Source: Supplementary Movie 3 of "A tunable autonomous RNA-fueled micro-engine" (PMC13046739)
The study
The authors build a hinged device from four DNA origami rods (each about 410 nm), anchored to glass by the first rod, with a 500 nm FITC-dyed polystyrene bead on the far end of the arm. An RNA linker can bind two single-stranded DNA ends at the hinge; RNase H cuts RNA only when paired with DNA. Cell-free; no organism.

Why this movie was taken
It is the run with RNA (500 nM) and RNase H (80 nM) together, at 37 °C; companion movies show the device without either, and with RNA only. Right: raw fluorescence video with the tracked bead and an immobilised bead labelled "Reference particle" (drift correction); scale bar 4 µm. Middle: bead x-y position in µm; blue dots, unfolded control; red dots, folded control; black line, path in this run. Left: relative distance against time in s (below zero is scored unfolded, above zero folded); blue and red, controls; grey, raw data of this run; black, smoothed. The whole plot is drawn from the start; a vertical line, apparently a time cursor, is near 210 s in the first frame. Played at 10× real time.

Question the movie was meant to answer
Where does the bead move over time, relative to the two control regions, when RNA and RNase H are both present?

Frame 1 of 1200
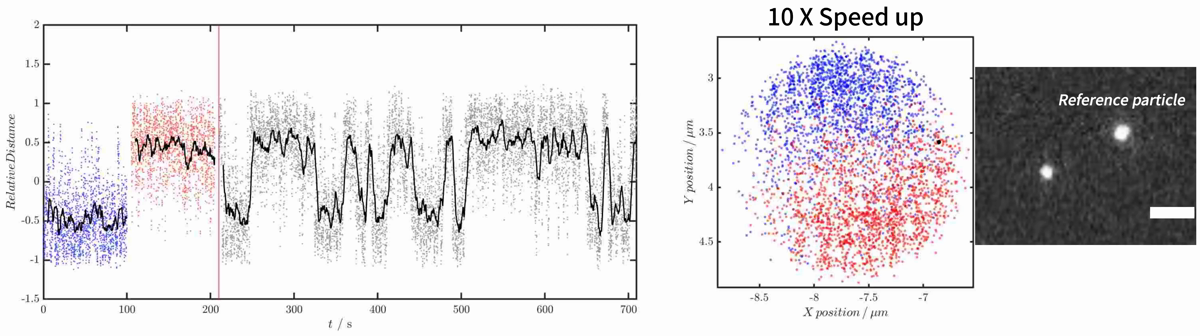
The system is a cell-free hinge of four DNA origami rods, fixed to glass by its first rod, with a bead at the far end of the arm reporting its shape. Thermal motion swings the arm constantly, so each conformation appears as a cloud of bead positions; in the controls the unfolded and folded clouds are centred roughly 1 µm apart but overlap. RNA should bridge the two single-stranded DNA ends at the hinge and hold it folded. RNase H should then cut the RNA in that RNA–DNA hybrid while sparing the DNA, so the hinge can reopen and take a fresh RNA. The run asks whether binding and cutting together make one device cycle, with RNA consumed as fuel.

At the start, the bead sits at the edge of its tethered range, near the border between the clouds, so this single position cannot assign a state. The pre-drawn plot helps: its first raw points lie at the folded level for about 3 s before dropping to the unfolded one, so the hinge may already be bridged, or may simply be caught on a swing. The smoothed trace begins about 5 s after the raw points, as an average over the preceding seconds would, so it reaches each change late. It alternates between the two control levels with uneven dwell times, which the bead's path can be checked against.

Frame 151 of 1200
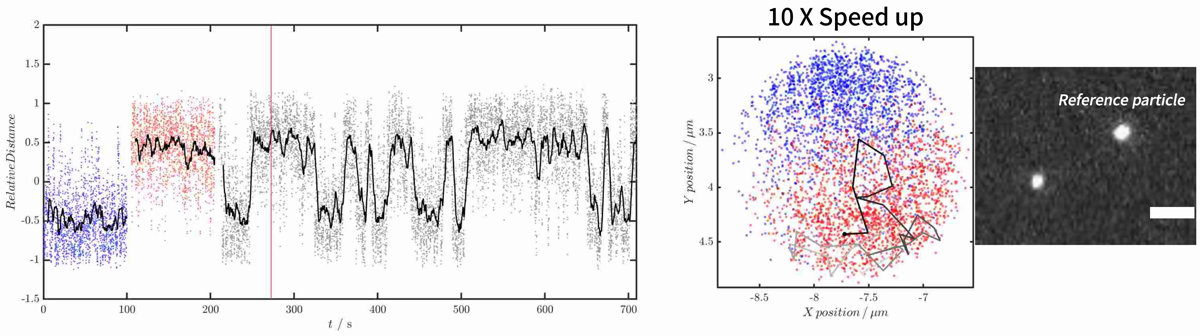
The hinge makes its first lasting switch here, from open to folded. The arm starts on the folded side: for the first 3 s the bead stays among folded positions, then crosses at about 213 s. In the unfolded control it never stays across for more than about 2 s, so this may be the end of a fold already in place when recording began, or an unusually long swing.

For the next 33 s the bead roams mainly the unfolded cloud, yet the arm makes several deep sweeps into folded positions, near 216, 222, 226, 230 and 244 s. All are reversed within a few seconds, so thermal motion alone can bring the arm over without locking it.

At about 247 s the bead crosses and this time stays among the folded positions to the end of the interval. Probably an RNA already paired with one DNA end caught the other during such a swing: the heat supplies the movement, and base pairing keeps it. The bead still wanders widely, as in the folded control, so the bridge biases the arm without freezing it.

The fold has lasted about 25 s, with no sign yet of release by RNase H. One folding could come from RNA alone; reopening is the test of cutting.

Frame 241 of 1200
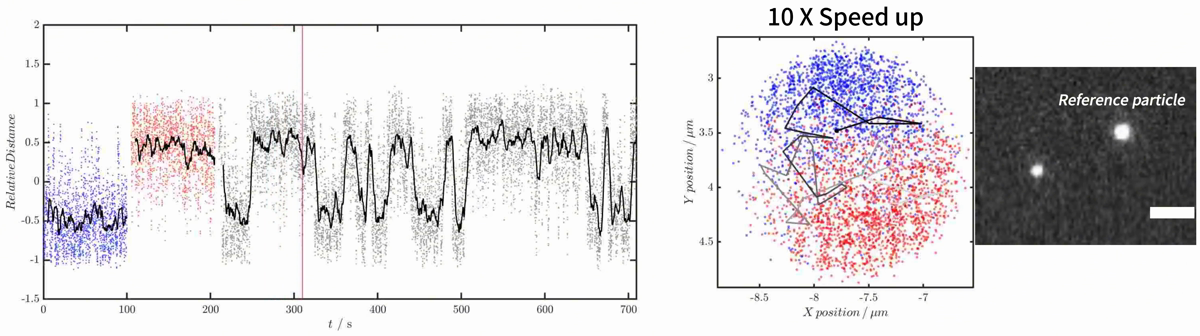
The RNA bridge apparently holds the hinge folded through most of this interval, so the first fold has now lasted just over 60 s. The bead keeps sweeping the folded-control cloud. A swing into the unfolded side near 278 s is soon reversed, and so is a deeper one near 283 s that carries the bead to the far part of the unfolded cloud, as expected if the bridge pulls a flexible arm back. RNase H has therefore not yet released the hinge, perhaps because it has still to find or cut the hybrid, or because cut RNA pieces stay paired for a while.

From about 308 s the arm makes a longer visit, with several successive bead positions in the unfolded cloud. In the RNA-only control such visits end within about 1 s. This one, at 2 s or so, is a little longer than thermal motion produced there, so a long excursion against an intact bridge and a release just beginning both remain possible; the bead's next positions must decide.

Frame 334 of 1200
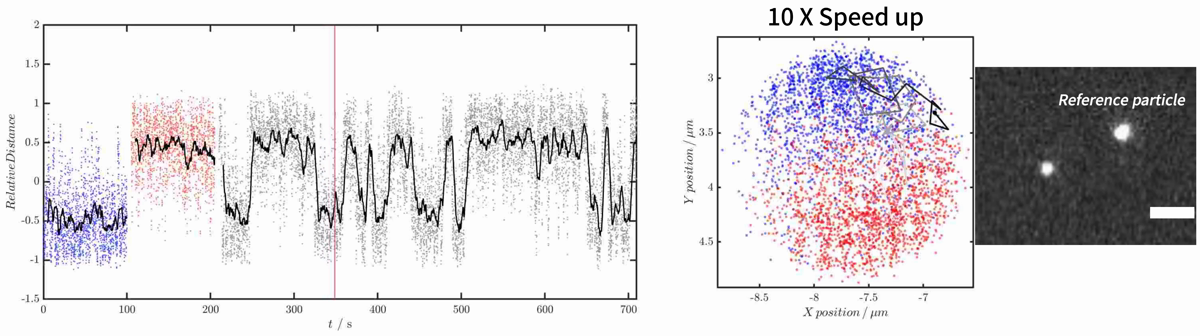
The hinge now reopens for the first clear time, which is the step RNase H is meant to provide. At about 317 and 323 s the bead is back deep among the folded positions, so the 309 s visit was a passing excursion or was quickly recaptured. At about 324.5 s it crosses to the unfolded cloud, ending a fold of nearly 80 s. Through 349 s it stays mostly there. The arm still sweeps deep into folded positions, near 331, 336, 341 and 349 s; the first three are soon reversed, and the last is too recent to judge.

Probably RNase H cut the paired RNA and the fragments, held by fewer base pairs, let go. The long hold followed by a crossing within about 1 s fits a single bridge failing, after which thermal motion reopens the arm. The bead's return to the original unfolded region suggests the origami and its anchor survived.

An intact RNA could also have detached by itself. The RNA-only run shows no such reopening in 100 s, which favours cutting, but it is short and used less RNA (100 nM), so it cannot exclude an occasional spontaneous release. Refolding would show the DNA ends remain usable.

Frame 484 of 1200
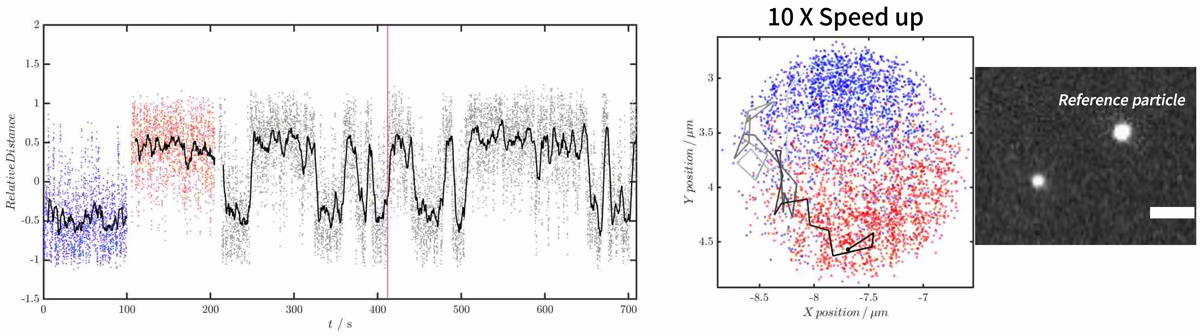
The hinge now refolds, showing that its DNA ends remain usable, and it goes on to switch repeatedly: two complete folds and the start of another fall in this interval. At about 358 s, after roughly 34 s open, the bead crosses deep into the folded cloud. It stays there until about 373 s, then reopens for some 12 s, keeping mainly to the unfolded cloud apart from brief sweeps back. The smoothed trace falls to −0.5 in that gap, the full unfolded level, which no dip in the RNA-only control approaches; this is a real opening and not a swing within one fold.

The bead is deep among folded positions again by about 386 s, but only for some 7 s, and by 394 s it is well inside the unfolded cloud. After about 17 s there, with two or three reversed sweeps, it crosses near 410 s and is still on the folded side at the end.

Probably each cycle clears cut RNA from the ends and lets another strand bridge them. The uneven holds, so far about 78, 15 and 7 s, fit chance binding and cutting at one hinge. The 7 s fold is the least secure, although the unfolded control never stays on the folded side for more than about 2 s. An intact RNA letting go of one end could look similar.

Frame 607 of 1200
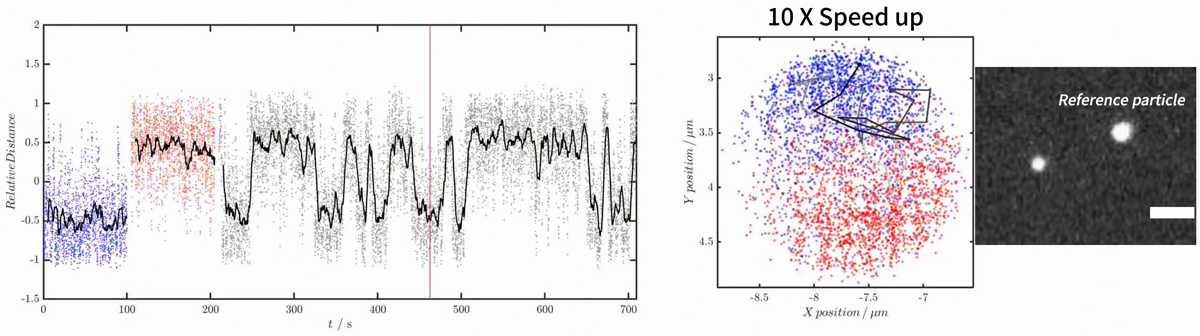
The hinge completes another fold and reopening, so the crossing near 410 s was a true fold, the fourth: the bead is still among the folded positions at about 420, 429 and 437 s. A looser stretch near 432–434 s, when the bead often strays to the border, is recovered. At about 441 s it crosses into the unfolded cloud and, apart from a sweep back near 442 s, keeps mainly to it. This fold lasted roughly 31 s, shorter than the first and longer than the second and third, as expected if chance governs when RNase H cuts the bridge.

The open arm then swings back: leading up to 454 s the bead makes several successive visits to the folded side, sweeps through the unfolded region and again dips past the border. Yet by 463 s it is back in the unfolded cloud, and the smoothed trace stays below zero. Reaching folded positions is therefore not enough to lock the hinge. Perhaps no RNA was on the ends, cut fragments still occupied them, or each end carried its own RNA, leaving neither free to be bridged.

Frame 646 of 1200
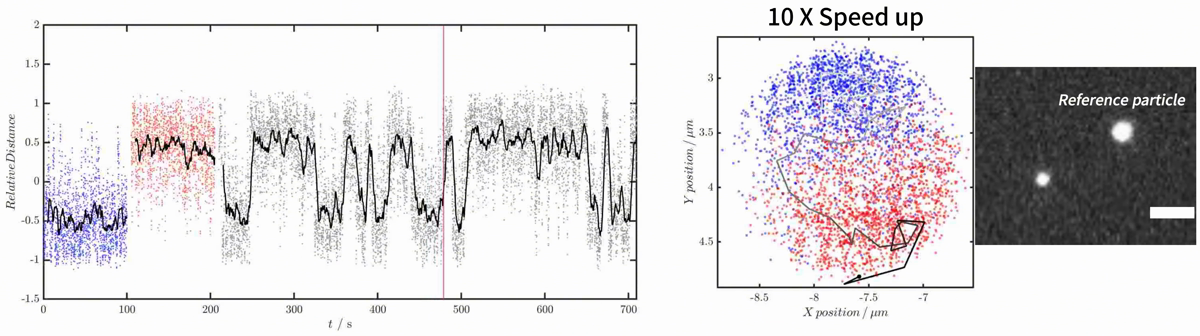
The open hinge keeps testing the folded position and, by the end, probably begins its fifth fold. Until about 471 s the bead stays mostly in the unfolded cloud, confirming that the excursions near 454 s were not captures. The arm then makes two deep sweeps through folded positions, near 472 and 475 s, and each time returns to the unfolded side. Near 477 s it swings over again and stays for several successive positions in the folded cloud and just beyond its outer edge.

This third arrival may be the one an RNA catches, after about 36 s open, the longest opening so far. The failed sweeps support the idea that capture is limited by whether a usable RNA and a free DNA end meet, rather than by the arm's reach. An extreme position alone cannot prove a bridge, and two seconds among folded positions is no more than the unfolded control reaches by thermal motion, so how long the bead stays must decide.

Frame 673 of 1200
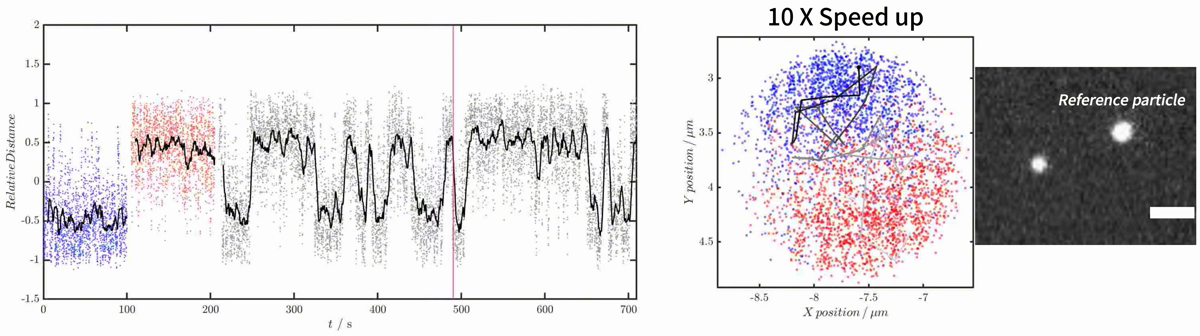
The hinge completes a short fifth fold and reopens, so the arrival near 477 s probably was a capture. For about 11 s the bead stays almost entirely among the folded positions. Near 482 s it swings along the edge of its range to the border with the unfolded cloud, yet it is back by 484 s, whereas the two earlier sweeps had ended within a few seconds. The smoothed trace also reaches about +0.5, a level the unfolded control never approaches, which makes a purely thermal excursion unlikely.

Release is abrupt: still folded near 488 s, the bead passes along the border and is well inside the unfolded cloud by about 490 s. Probably RNase H cut this hybrid early, and the arm then relaxed within about 2 s, so the waiting time lies in the chemistry rather than in the arm's motion. A partly paired or intact RNA letting go could look the same.

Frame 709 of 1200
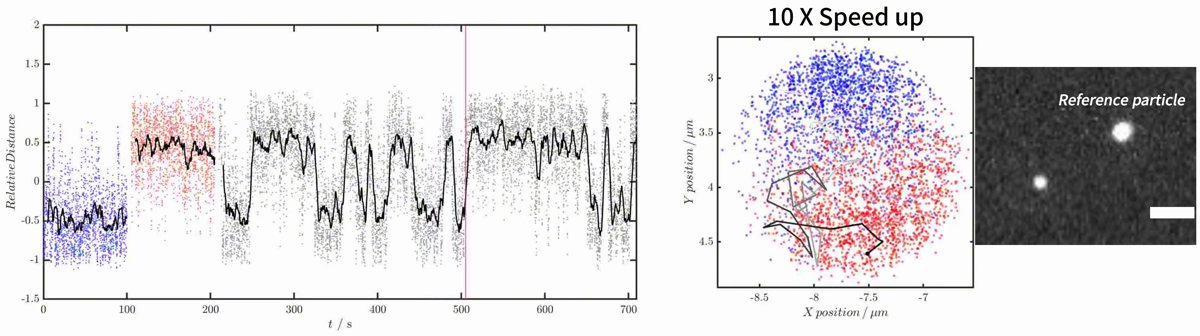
The hinge stays open for only about 15 s before probably beginning its sixth fold. Until about 498 s the bead keeps largely to the unfolded cloud, straying past the border near 492 s. The arm then makes two sweeps into folded positions, around 500 and 502 s, and returns each time, being inside the unfolded cloud again at about 503 s. Within the next second or so it crosses over and remains on the folded side for many successive positions.

As before the fifth fold, failed sweeps precede the likely capture, which again suggests that reaching the folded shape is easy and that pairing at the hinge decides the switch. The open time resembles the two brief openings, of about 12 and 17 s, and is less than half the longer ones of 33–36 s, consistent with chance binding; perhaps an RNA was already on one DNA end. A few seconds among folded positions cannot yet prove a bridge.

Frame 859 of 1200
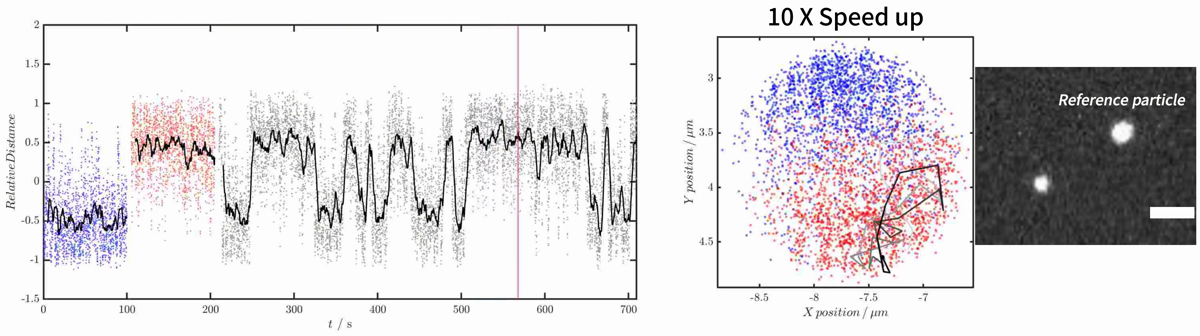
The hinge stays folded throughout this interval, so the crossing near 504 s was a real capture and the sixth fold has now lasted just over 60 s. Shortly before 515 s the arm swings back into the unfolded cloud, but it soon returns. Later swings out to the border, near 525 s and again just before 557 s, are reversed too. Otherwise the bead stays deep among the folded positions, and the smoothed trace remains at or slightly above the folded-control level.

The bead still sweeps most of the folded cloud, which argues against it having stuck to the glass: the RNA bridge probably pulls back an arm that is still free to move. With earlier folds lasting from about 7 to 80 s, this long hold fits RNase H cutting at random times. It could also hide a cut followed by such quick recapture that the arm never settled open; the bead's position cannot separate one lasting bridge from two in quick succession.

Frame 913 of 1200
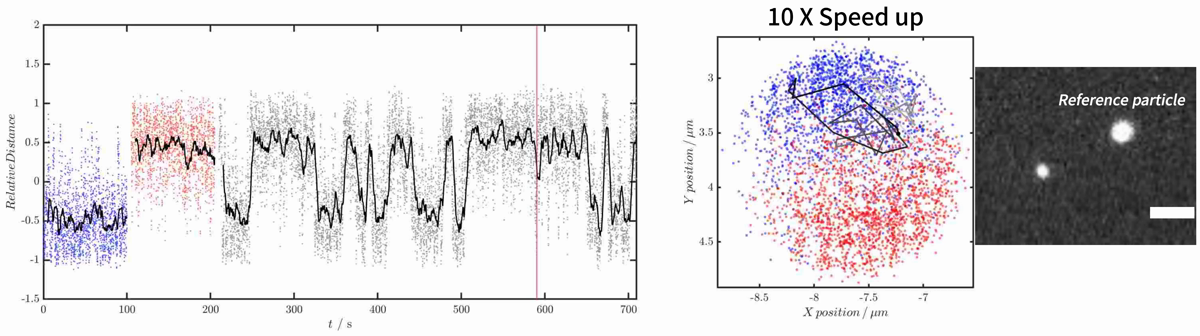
The bridge holds the hinge folded for most of this interval, then the arm makes its most sustained departure of the sixth fold. A swing into the near edge of the unfolded cloud is reversed by about 571 s, and the bead then ranges over folded positions until about 587 s, roughly 83 s after capture. By about 590 s it has made many successive moves within the unfolded cloud, with no return yet.

RNase H may have cut the bridge here. About 2 s away is already longer than any unfolded-side stay in the RNA-only control, where the arm returns within about 1 s. Yet the visit near 309 s, during the first fold, was similar and was reversed, so a long thermal excursion against an intact bridge remains possible, as does a release that a fresh RNA could soon undo. Only the next few seconds can tell.

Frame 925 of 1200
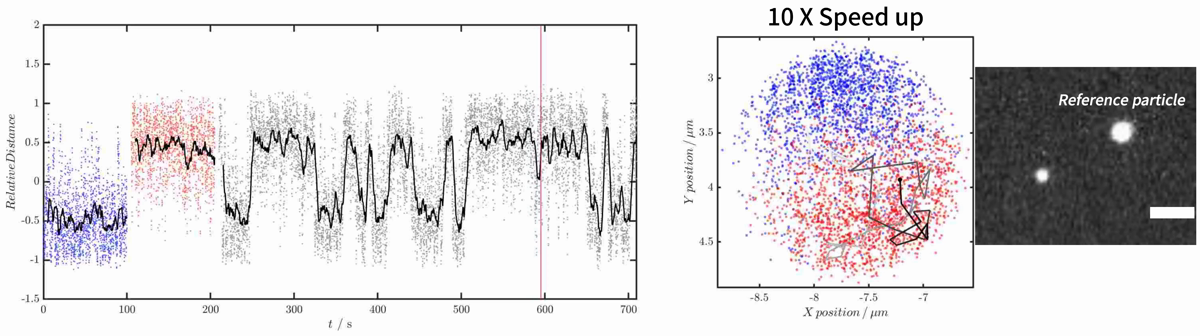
The arm swings straight back, so the departure near 588 s did not become a settled reopening. By about 591 s the bead has crossed to the folded side, and by 592 s it is well inside that cloud. Near 593 s it makes one more loop through the border into the near edge of the unfolded cloud, then returns within about a second and stays among folded positions to 595 s, as the smoothed trace recovers from near zero.

Only about 3 s were spent away, against roughly 12–36 s for the clear openings, which fits an intact bridge pulling back an arm on a long thermal excursion. However, neither the visit nor the trace's fall to zero has an equal in the 100 s RNA-only control, so cutting and recapture is a serious alternative. Measured DNA hybridisation rates of 10⁴–10⁶ per molar per second (PMC8251828) would let 500 nM RNA reach a free DNA end in about 2 s at the fast end and minutes at the slow end. Recapture this quick would therefore need fast pairing, or an RNA already waiting on one end. The sixth fold, now about 90 s old, may be a single bridge or two.

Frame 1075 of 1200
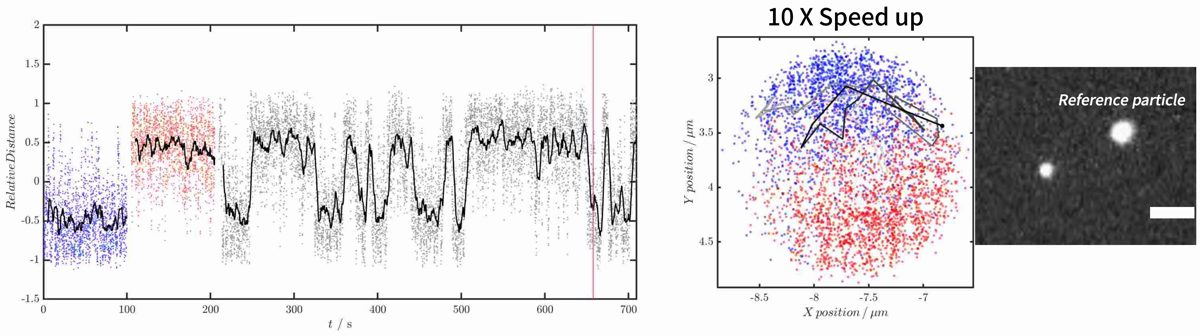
The hinge reopens near the end of this interval, closing a sixth fold of about 146 s, by far the longest hold if it was one bridge. Until then the bead mostly ranges over folded positions, but the arm keeps making short visits to the unfolded side, the longest, near 604 s, lasting about 2 s and others, near 616, 622, 627 and 637 s, ending within a second or so. Each is reversed, and the smoothed trace only dips without reaching the unfolded level.

These visits, following the one near 588 s, make the later part of the fold look less steady than its first 80 s. An intact bridge under thermal motion could explain them, but so could release and quick recapture, so a single bridge is uncertain.

The departure at about 650 s differs: the bead is deep among folded positions just before, is across within a second, and then keeps mainly to the unfolded cloud for 7 s, apart from a sweep back near 655 s. The trace falls below zero. Probably RNase H has finally cut the bridge, leaving an arm that still opens normally after its longest hold.

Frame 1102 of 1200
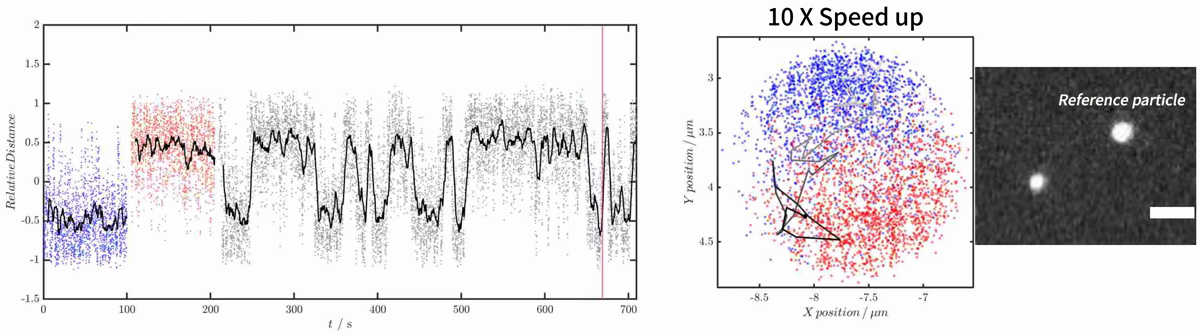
The hinge confirms its reopening and then, after roughly 17 s open, probably starts a seventh fold. Near 659 s the arm sweeps right across the folded cloud to its outer edge, yet within a second or so the bead is back in the unfolded cloud. It stays mostly there until about 665 s, apart from brief swings along the edge of its range, and the smoothed trace bottoms near −0.7. The long sixth fold therefore ended in a genuine release, and the freed arm reopened fully.

After reaching the border near 666 s, the bead crosses over and by about 668 s has made several successive moves among folded positions. As before the fifth and sixth folds, a deep sweep without capture precedes the likely one, perhaps because cut fragments still occupied a DNA end at first. These few positions alone cannot show a bridge.

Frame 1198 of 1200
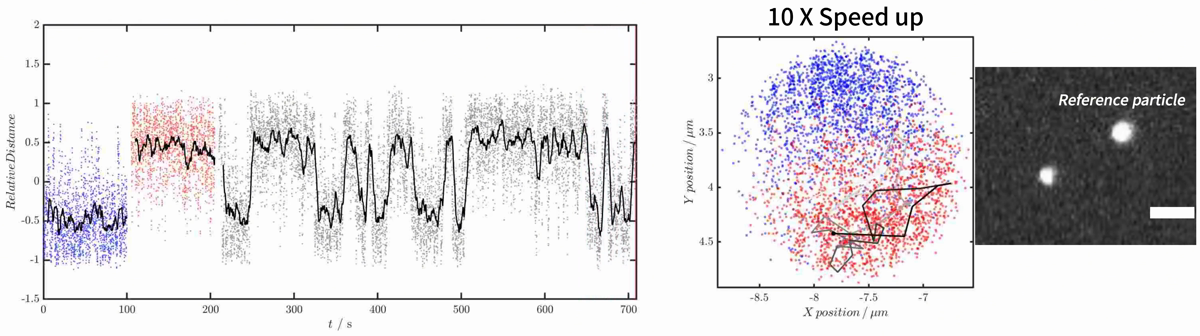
The hinge completes a short seventh fold, reopens, and probably folds an eighth time as the recording ends. At about 675 s the bead is deep among the folded positions and even beyond their outer edge, supporting the capture near 668 s. By about 676 s it has crossed into the unfolded cloud, so this fold lasted only about 8 s.

The arm then stays mostly open for some 26 s. It strays to the border near 688 s and makes one sweep right across the folded cloud near 690 s, but returns at once. Near 702 s it crosses again, and this time nearly every position to the end, more than 7 s, is on the folded side. The smoothed trace climbs from −0.5 to +0.5 in these last seconds, the level of the earlier folds and one the unfolded control never reaches. A bridge is therefore likely, although its release lies beyond the recording.

Over the run, one hinge probably folded eight times and reopened after seven of them, with irregular waits and no clear loss of function. That fits repeated RNA capture and RNase H cutting, although the bead cannot show cutting directly. The RNA-only run shows no reopening, but in only 100 s.

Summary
The device is one DNA origami hinge anchored to glass, whose heat-driven arm sweeps a bead across overlapping unfolded and folded clouds. RNA should hold it folded by bridging two DNA ends; RNase H should cut the paired RNA and let the arm relax, with RNA as the consumed fuel.

The bead spent its first 3 s on the folded side, perhaps the end of an earlier fold, and crossed to the unfolded cloud at about 213 s. Probable folds then ran from about 247 to 324, 358 to 373, 386 to 393, 410 to 441, 477 to 489, 504 to 650 and 668 to 676 s, and an eighth began near 702 s and was still held at the end. Completed holds lasted from about 7 to 146 s and the openings between them from about 12 to 36 s. The hinge was folded for roughly 60% of the time and showed no clear loss of function.

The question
The bead moves back and forth between the two control regions, staying in each for irregular times rather than settling in one. The movie answers this clearly for position: frames 151 (folding), 334 (reopening), 484 (repeated switching), 673 (short fold and release), 1102 (reopening and refolding) and 1198 (last folding) show it, and the smoothed trace agrees, reaching each change 2–3 s late. The companion runs give the scale of thermal motion alone: in 100 s each, the bead crossed to the wrong side for no more than about 2 s without RNA and about 1 s with RNA only, and neither smoothed trace crossed zero.

The mechanism is answered only partly. The bead reports neither RNA binding nor cutting, the clouds overlap, and this is one device. The RNA-only run shows no reopening, which supports release by RNase H. But at the release rate seen here, seven in about 305 s folded, an equally leaky bridge would still show none in 100 s about one time in ten. That run also used 100 nM RNA rather than 500 nM. A longer control at matched RNA is needed.

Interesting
First, the open arm often reached folded positions without locking (for example near 216, 331, 454, 472, 475, 500, 659 and 690 s). Capture is probably limited by pairing at the hinge; I am fairly confident. Open times averaging about 24 s at 500 nM RNA would mean an apparent rate near 10⁵ per molar per second, within the range measured for DNA hybridisation (PMC8251828), so waiting for a strand from solution could suffice. Varying RNA concentration would test this. If open times lengthen at high RNA, each end may carry its own RNA, blocking the bridge.

Second, fold lifetimes varied about twentyfold. This could reflect random enzyme arrival, slow cutting, or cut fragments that leave slowly. The bacterial enzyme binds the inner part of an RNA–DNA hybrid with a dissociation constant near 10 nM (PMC8886854). If the enzyme here is similar, 80 nM should keep the hybrid mostly occupied, so arrival need not be the slow step. Too few events exist to choose. Dwell times from many hinges at several RNase H concentrations would help: fragment release should set a limit that more enzyme cannot shorten.

Third, within folds the arm made long, reversed visits to the unfolded side, about 2–3 s near 309, 588 and 604 s, longer than any in the RNA-only control. These may be rare thermal excursions against an intact bridge, or cutting followed by quick recapture; I cannot tell. An uncuttable linker watched for longer would show how often excursions alone occur, and a FRET pair across the hinge could detect brief release.

